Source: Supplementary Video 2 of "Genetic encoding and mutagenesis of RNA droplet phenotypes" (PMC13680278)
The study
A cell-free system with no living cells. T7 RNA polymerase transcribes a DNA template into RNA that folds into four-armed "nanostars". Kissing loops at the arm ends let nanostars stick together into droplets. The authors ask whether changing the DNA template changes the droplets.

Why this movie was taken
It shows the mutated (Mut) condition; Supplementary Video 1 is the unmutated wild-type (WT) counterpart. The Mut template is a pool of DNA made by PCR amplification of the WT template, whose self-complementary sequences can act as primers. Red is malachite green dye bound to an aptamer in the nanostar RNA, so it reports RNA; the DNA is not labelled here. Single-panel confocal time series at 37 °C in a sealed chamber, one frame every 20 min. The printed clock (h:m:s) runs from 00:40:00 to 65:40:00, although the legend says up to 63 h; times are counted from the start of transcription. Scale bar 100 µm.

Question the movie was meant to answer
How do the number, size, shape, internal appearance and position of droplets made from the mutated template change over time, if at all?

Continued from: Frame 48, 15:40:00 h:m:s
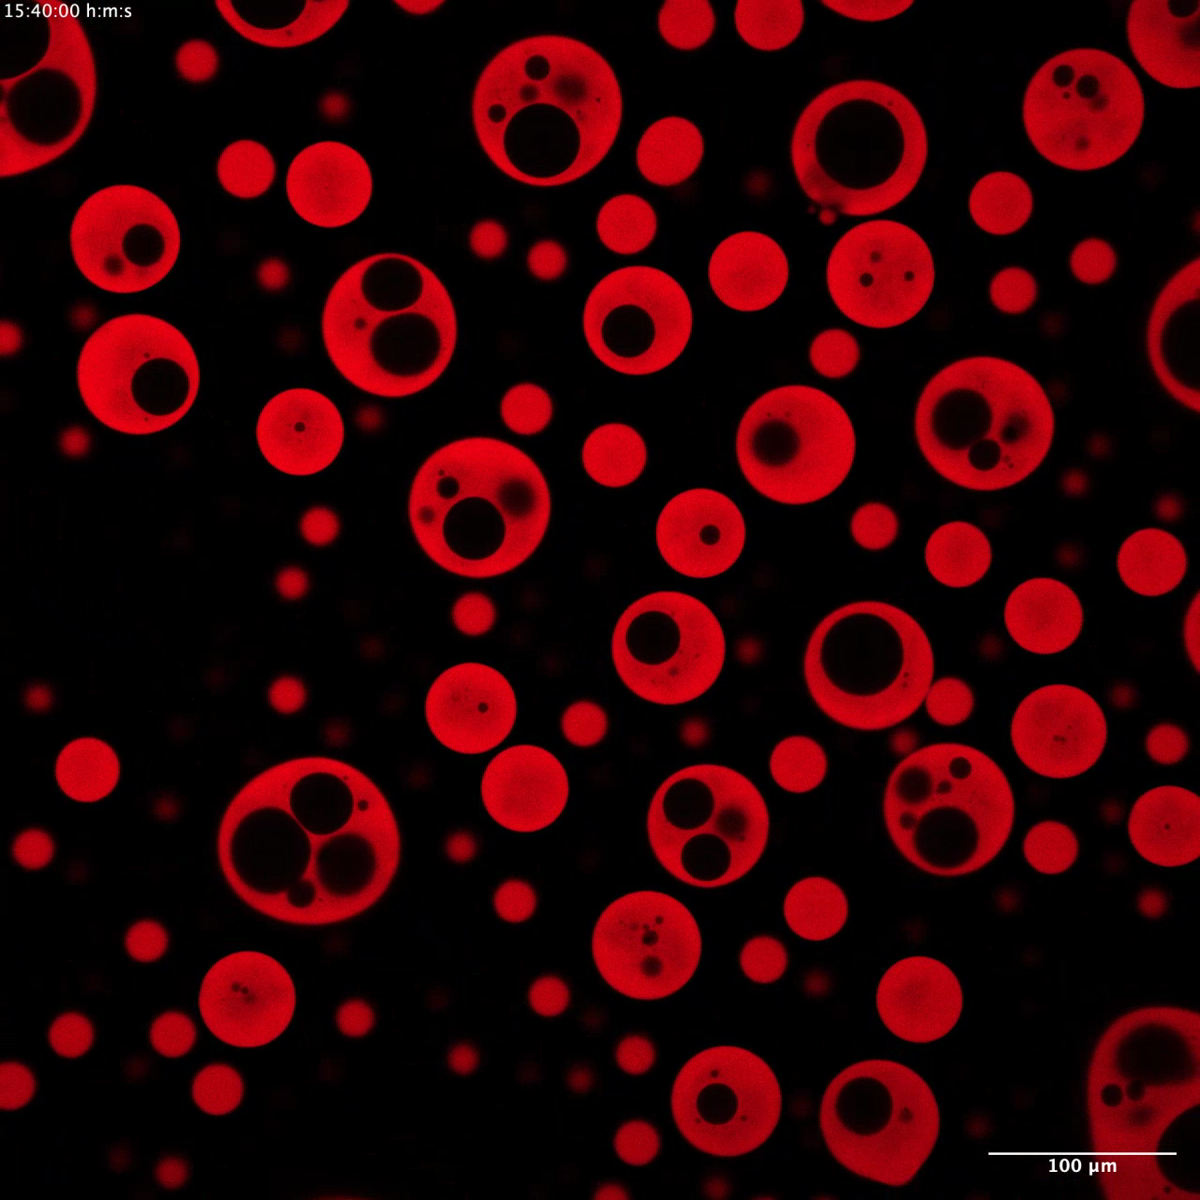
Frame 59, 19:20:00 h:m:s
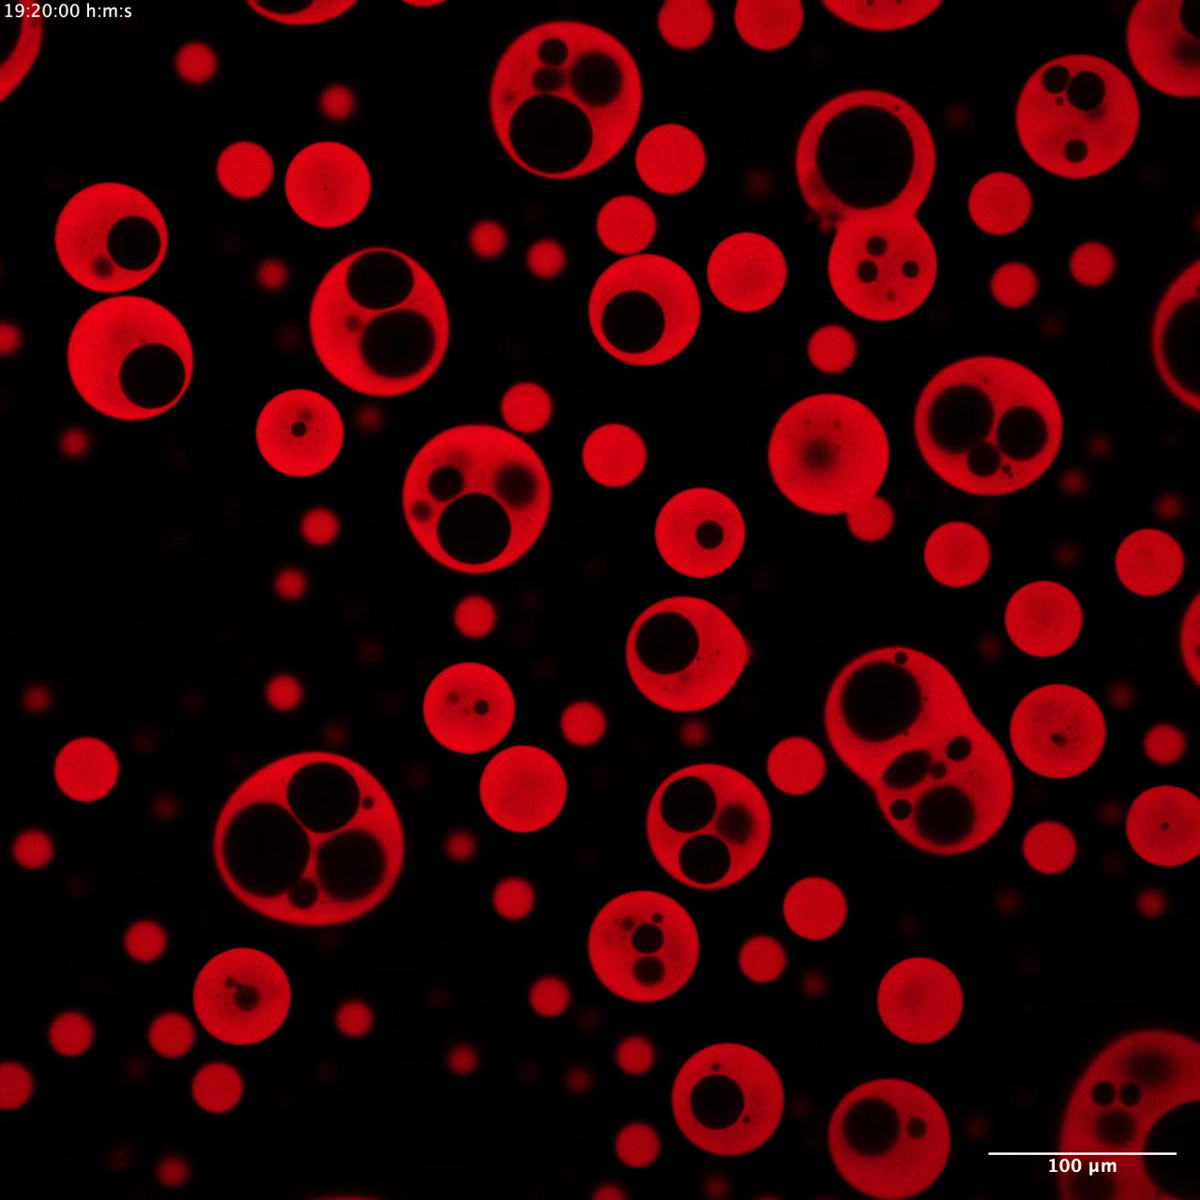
Fusion picks up again, now mainly among the vacuolated droplets, which drift while most solid ones stay put. One hollow droplet swallows a small neighbour by about 17:00, bulges toward a multi-void droplet, and the two share a broad neck by 18:40. At 19:20 they still form a peanut shape, and the void nearest the neck is stretched, as if RNA flowing into the junction deforms it. The voids stay separate, so the outer surfaces join before the RNA walls between voids rupture.

Two other contacts form by 19:20, one already with a neck, and one droplet reaches its partner by moving nearly 20 µm. Swelling narrows gaps but cannot explain that shift. Other travelling single-void droplets again lead with their RNA-thick side and carry the void behind, so an off-centre void may set the direction; being lighter or less held by the chamber floor could make movement easier but would not choose a heading.

Void inflation continues: one goes from about 47 to 53 µm inside a host that barely widens, while unfused solid droplets keep nearly the same width. Another void blurs and seems to shrink, probably because it left the focal plane. The droplet pointed at 15:40 is round again, so the RNA remains fluid.

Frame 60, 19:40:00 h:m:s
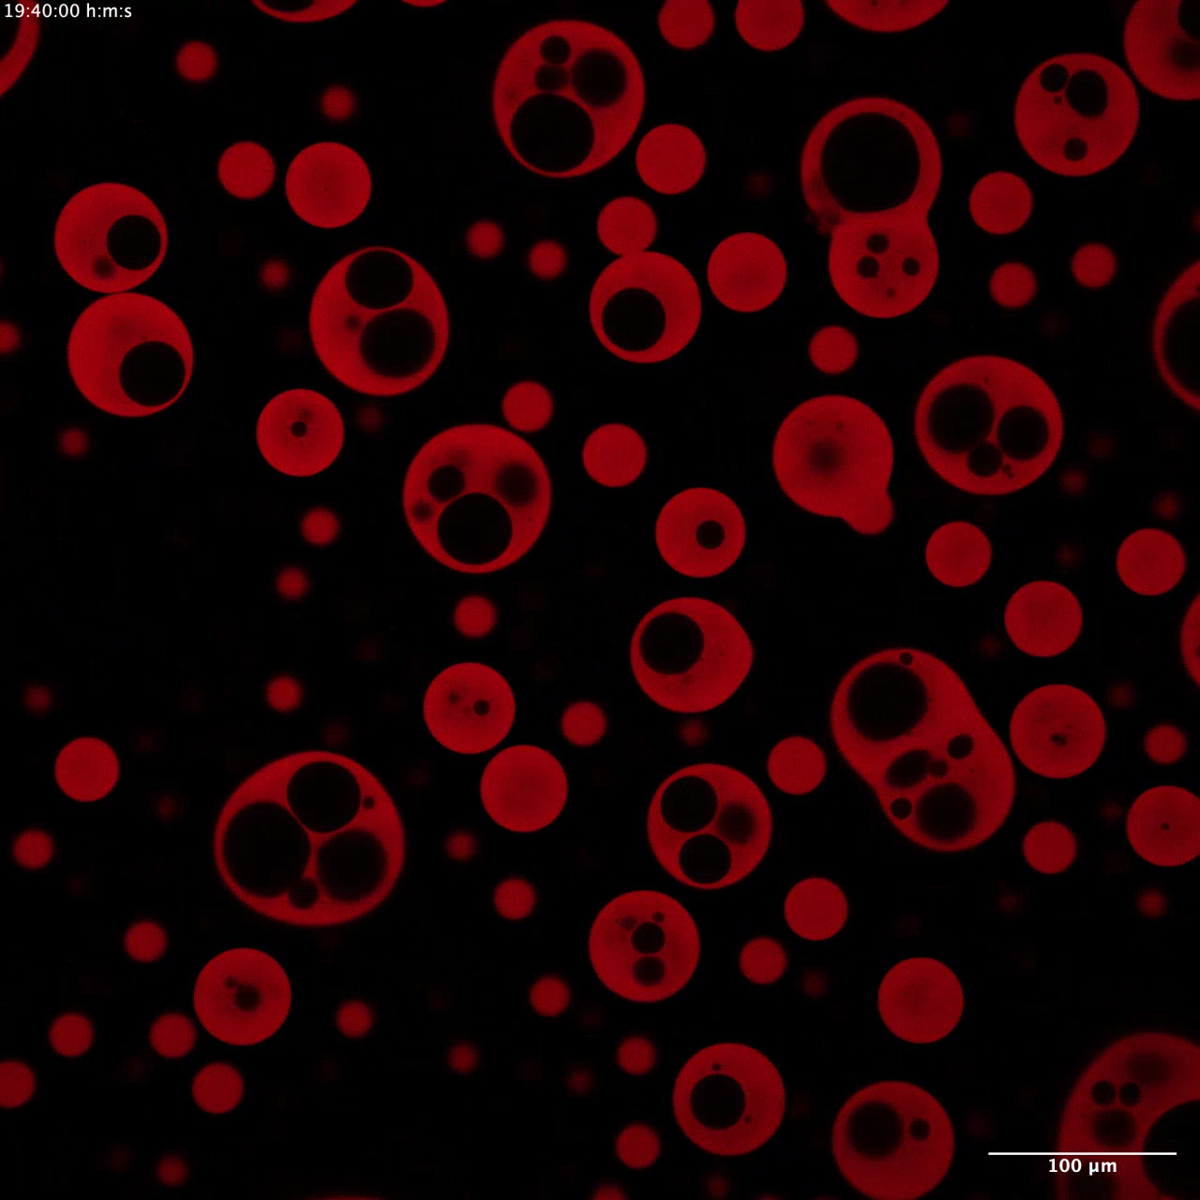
The droplets are relaxing the junctions formed by recent fusions, with the tightest curves going first. A small droplet that had only just touched a large, nearly solid one now opens into it through a broad neck, leaving a blunt bulge, so RNA can join across a contact within 20 minutes. Another droplet's tip has nearly flattened, probably finishing a small merger. Larger partners are slower: the hollow droplet and its three-void neighbour draw about 5 µm closer while their neck fills out, and the peanut's waist shallows. That fits surface tension pulling against viscous RNA. Their voids stay separate, and the one near the peanut's waist is still stretched.

A singly vacuolated droplet now meets a small solid neighbour, without a clear neck. Void inflation is too slow to detect in this step. Malachite green dims by about 30% in every droplet at once while sizes hold, and the WT movie dims by the same fraction at the same clock time, so this is a change in illumination or detection rather than RNA loss.

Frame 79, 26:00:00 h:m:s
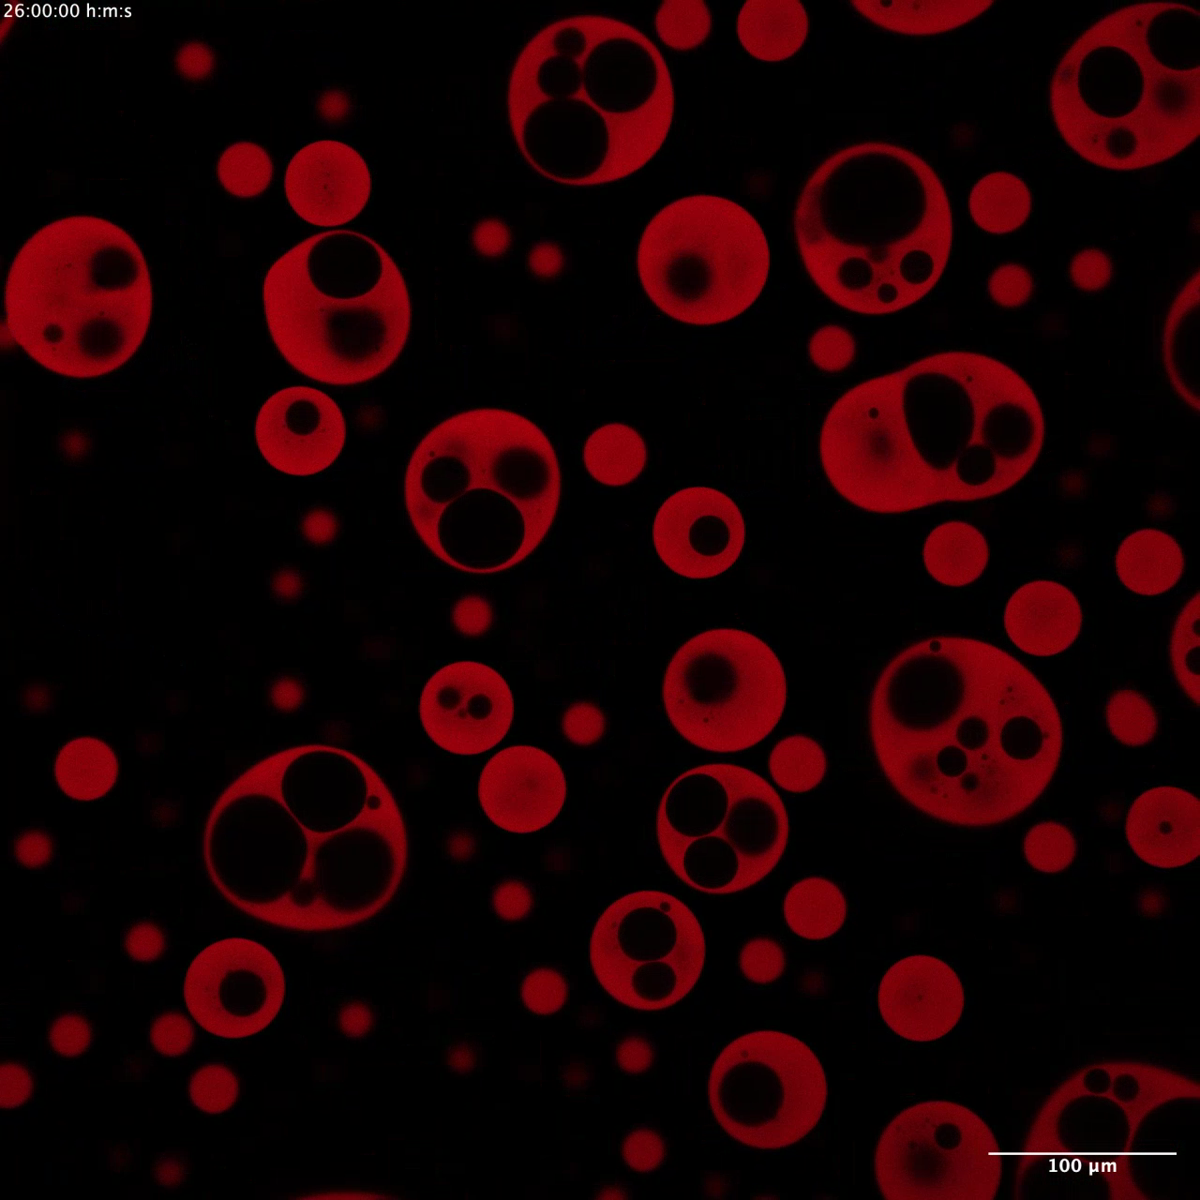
The RNA phase now coarsens mainly by hollow droplets merging with their neighbours, which supports my earlier view that they move and meet more than solid ones do. The travellers cover 10–20 µm or more in a few hours and nearly always with the void trailing. The two single-void droplets that lay in contact at 19:40 share a neck by 20:40, and the body is nearly round by 26:00. Another hollow droplet absorbs two solid neighbours in turn. The earlier peanut takes in one more partner, and most small mergers heal within a few hours, so the RNA is still fluid after a day.

Merging still pools RNA faster than voids: the fused bodies keep separate voids. A nearly solid droplet touches a three-void droplet at 24:00 and opens broadly into it by 25:00, squeezing the nearest void into a wedge that persists at 26:00, probably as viscous RNA flows past.

Voids also enlarge without host fusion. One small cluster becomes a single void of about 25 µm in a host that barely widens, perhaps partly by void merging. Unfused solid droplets do not grow; they narrow by about 0.5–1.5 µm in this plane, most in the smallest, arguing against much new RNA condensing there.

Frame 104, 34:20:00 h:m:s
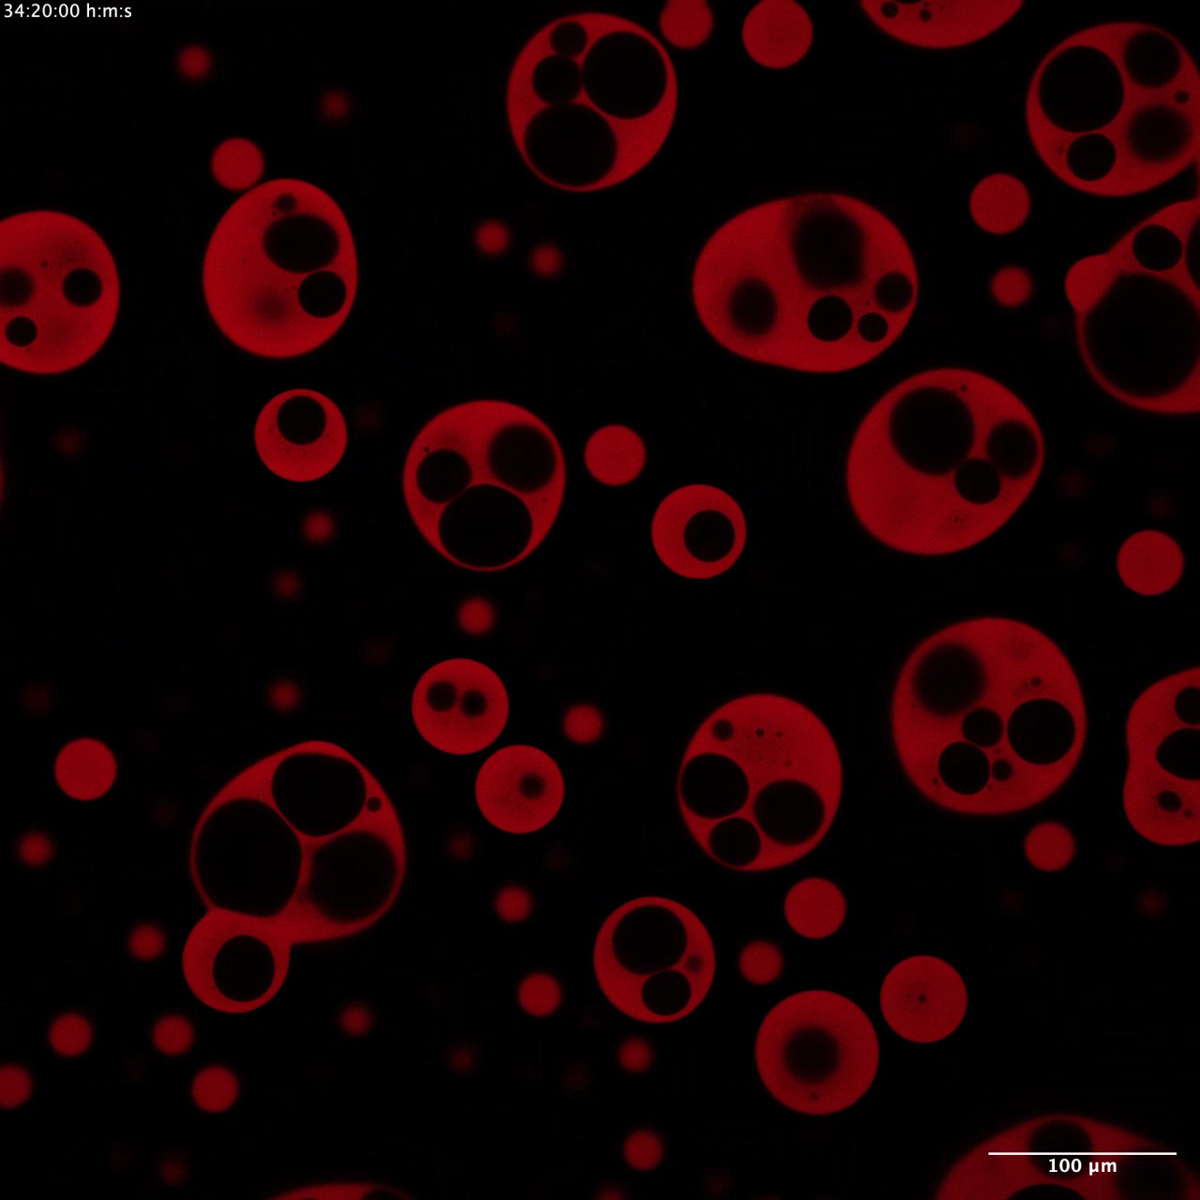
Hollow droplets keep sweeping up their neighbours, and the RNA remains fluid past 34 hours. One two-void droplet takes in a solid partner, a three-void droplet joins a single-void and a solid one, and another hollow pair also captures a small satellite. Small additions heal within a few hours, whereas that larger pair is still oval at 34:20. A newly bridged hollow pair has only a narrow neck. Many small solid droplets have not moved, probably because they rest on the chamber floor.

Voids from different partners still stay separate. The wedge-shaped void seen at 26:00 is now nearly round as its host relaxes, supporting flow as the cause of its distortion. The single-void partner's large void fades from view after fusion; it may have left the plane, merged or emptied outside.

Inflation continues without fusion: two voids widen from about 20 to 27 µm while their hosts gain only 1–2 µm. A void also opens in a solid droplet about 45 µm wide, so hollowing is not limited to the largest bodies.

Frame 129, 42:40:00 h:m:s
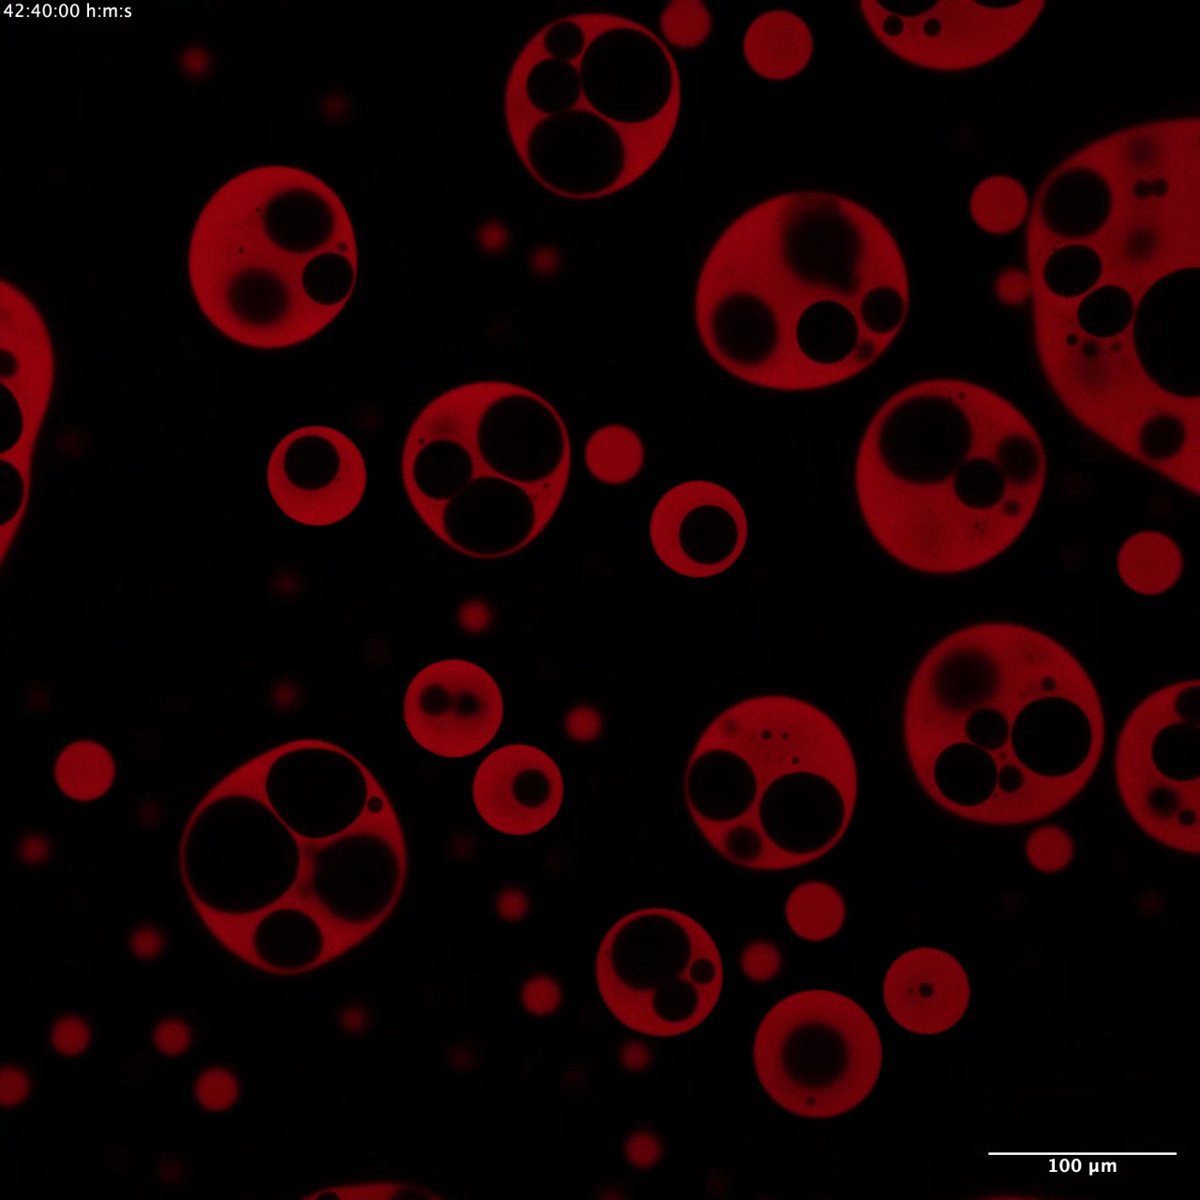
The RNA still flows past 42 hours, and the largest hollow bodies now pair up. Two multi-void droplets touch, share a neck by 37:00 and form one body, about 200 µm long and partly out of view, by 42:40. Voids near the old junction are oval, consistent with RNA streaming past them. The narrow-necked pair broadens by 35:40 and is nearly round by 40:00, yet its four main voids stay separate, so RNA walls between voids still outlast outer contacts.

Hollow droplets again do the gathering. One absorbs a solid satellite by 38:40 and is smooth about three hours later. A single-void droplet drifts over 20 µm with its void at the rear, turns briefly pointed at 41:20 and rounds up about 3 µm wider; a faint satellite in its path has disappeared, so it was probably swallowed.

Inflation continues without fusion: one void widens from about 15 to 22 µm while its host gains 1–2 µm. Solid droplets do not grow; they narrow by 1–2 µm in this plane, as WT droplets of similar size do, so there is still little sign of new RNA condensing on them.

